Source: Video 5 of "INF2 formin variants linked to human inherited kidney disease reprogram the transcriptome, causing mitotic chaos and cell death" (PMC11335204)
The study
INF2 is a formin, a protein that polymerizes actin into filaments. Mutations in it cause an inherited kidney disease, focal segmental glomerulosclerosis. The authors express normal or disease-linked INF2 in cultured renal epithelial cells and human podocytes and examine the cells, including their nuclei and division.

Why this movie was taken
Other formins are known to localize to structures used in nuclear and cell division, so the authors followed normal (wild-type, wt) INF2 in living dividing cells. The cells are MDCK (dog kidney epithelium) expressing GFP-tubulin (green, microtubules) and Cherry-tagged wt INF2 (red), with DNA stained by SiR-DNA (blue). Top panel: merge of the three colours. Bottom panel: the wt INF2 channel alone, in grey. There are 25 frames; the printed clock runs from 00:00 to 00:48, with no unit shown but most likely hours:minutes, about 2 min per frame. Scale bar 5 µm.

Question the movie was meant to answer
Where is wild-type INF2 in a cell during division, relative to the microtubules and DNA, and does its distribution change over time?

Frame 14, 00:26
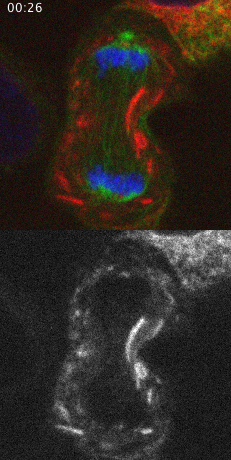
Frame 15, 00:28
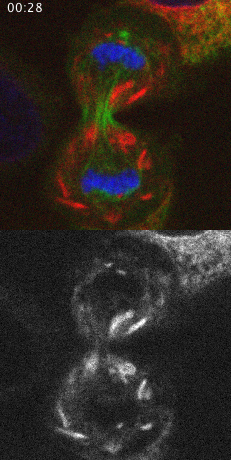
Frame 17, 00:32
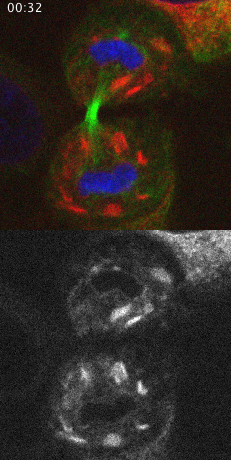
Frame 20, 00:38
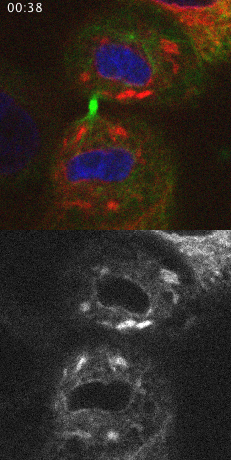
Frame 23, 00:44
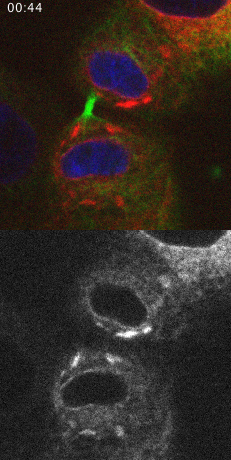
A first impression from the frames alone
One pair of INF2 rods is kept and joins end to end while most other INF2 bodies fade. Seen: INF2 rods beside the closed furrow lie obliquely at 00:28, turn to run along the sister-facing border by 00:38, look almost like one continuous line at 00:40-00:42, and are still bright, though thinner in the middle, at 00:48. Over the same minutes most other bodies dim or disperse. Simple return of mitotic membrane to the ER does not predict such selective retention. Established: INF2 has been linked to vesicle transport and lumen formation in epithelial cells, and cytokinesis can position new apical membrane in MDCK cysts. Inference: the rods could be a carrier or cortical pool building the new sister-sister border, or an ER stack trapped and flattened between the growing nucleus and the border. By 00:44-00:48 the rod lies very close to the nuclear rim, which keeps the second option open.

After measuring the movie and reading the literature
Tagged INF2 patches linger between new sister nuclei
In one dividing kidney cell, bright patches of tagged INF2, probably dense endoplasmic reticulum, stayed between each new nucleus and the sister cell while most patches elsewhere faded, and two in one daughter came to lie end to end without clearly fusing.

What can be claimed is small: one dividing MDCK cell, one plane. Nothing available identifies the rods by ER marker, electron microscopy or three-dimensional imaging, and no second wild-type INF2 division exists in the paper's movies.

Within that cell, the first reader saw something real. The two upper-daughter rods keep 69-88% of their above-background signal to 00:48, depending on the starting frame. All four tracked bodies on the sister-facing sides of the two daughters remain, whereas five of six elsewhere keep less than a quarter. The exception sits in the upper daughter away from the border and is its only tracked non-border body, so the contrast between sides rests on the lower daughter. One border body also lost more than half of its signal.

Two parts of the description fail. The pair is not unique, since the sister keeps its border bodies too (57%). And the rods are not shown to join: a dip in brightness stays between them and deepens by 00:44-00:48.

What are they? The paper calls such bodies clusters at the ER, and this isoform is ER-bound. In metaphase they appear as rings, sheets and rods around the spindle. In the lower far zone, bodies lose share while diffuse signal doubles and the total does not fall, as expected if their contents spread through the ER; respreading of the daughter may contribute. The rods come closer to the nucleus as it expands. I infer dense ER, pushed into line between nucleus and border. That confinement delays dispersal is a guess, and persistence before the nucleus is close argues against it as the whole cause. A mutant cell shows a lasting sec61-bright ER streak after division, in one daughter and oblique: such streaks can be ER, no more. Wild-type INF2 is present at about 3.7 times the endogenous level, so ER stacking by overexpression is a serious possibility.

The border-building carrier is unlikely. MDCK podocalyxin carriers go to the first cell-cell interface and bridge, but these rods stay 4-6 micrometres from the midbody, drift away from it and finish near the nucleus. No carrier or junction marker tests this directly.

Fig. 7A already pictures the rod at 50 minutes without comment in the passages read; Figs 1, 4 and S3 add no measure of it. The nearest other paper opened, PMC12143881, reports clearance of ER-enclosed aggregates at mitotic exit. What is left as new is the sister-side persistence and alignment in a single division: a modest new case of a known kind.

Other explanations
1. Overexpression-type ER stacks (organized smooth ER). Overlaps the best reading as its specific form, about 40%. For: rings and rods; wt INF2 is expressed at about 3.7 times endogenous in these cells (Fig. 1A), and its Cherry band is far stronger than R218Q's (Fig. S3B); overexpressed ER membrane protein stacks ER. Against: no EM; the bodies mostly disperse within 20 min.
2. Focal-plane selection as main cause of the side bias, about 20%. For: one plane, respreading daughters. Against: far-zone total signal stays up while it becomes diffuse. Not excluded for single bodies.
3. Border-building or apical carrier (first reader), about 5%. For: INF2 is linked to transcytosis and lumen formation (reference title); MDCK podocalyxin carriers go to the first cell-cell interface. Against: rods stay 4-6 um from the midbody, drift away and end near the nucleus. No carrier or junction marker, so untested.
4. Actin or contractile-ring remnant, about 4%. No actin channel here. In Video 2 cortical actin is separate from L76P, but that cell did not divide.
5. Bleed-through, display or bleaching, under 3%. Tubulin is not raised in rods; near and far differ in the same frames.

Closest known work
Nearest: PMC11335204 (source, opened): same cell and rod pictured, clusters assigned to ER. Left as new: only the measured persistence on the sister-facing side and end-to-end alignment, in 1 division.
PMC12143881 (opened): ER-enclosed misfolded-protein aggregates clear through mitosis and cytokinesis, needing ER reorganization. Same: ER-associated bodies disperse at mitotic exit. Differs: cargo, and no sister-side retention in the passages read.
PMC13337110 (opened): ER-sheet proteins lie away from centrosomes in early mitosis; fits the peripheral bodies, no post-division rods in passages read.
PMC11431639 (opened): WT INF2-CAAX on ER tubules and sheets with a perinuclear cluster; HeLa, no division in passages read.
PMC2737311 (opened): stacked ER from overexpressed membrane protein; no division result in passages read.
PMC4822036 (opened): podocalyxin carriers at the MDCK cleavage site; same interface, different place and cargo.
PMC11589041 (opened): INF2 review; no such body in passages read.
PMC11239909 (search hit, not opened): ER-nucleus junctions mature after mitosis.

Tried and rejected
Joining: the profile dip persists and deepens. Uniqueness of the pair: the lower daughter also retains. Bleaching or focal loss as sole cause: far-zone total kept while diffuse signal rises. Tubulin bleed-through and midbody attraction: no. ER analogue: only one oblique mutant streak. Inner-rod track in a check breaks at 00:36 because the two rods merge in the mask, so pooled masks were used. Earlier draft cited near-endogenous expression: that statement is for pathogenic INF2; wt is about 3.7 times endogenous, now counted for the overexpression rival. Searches 23, 24, 27, 36 and 37 gave no report of INF2 or ER rods along a sister border.

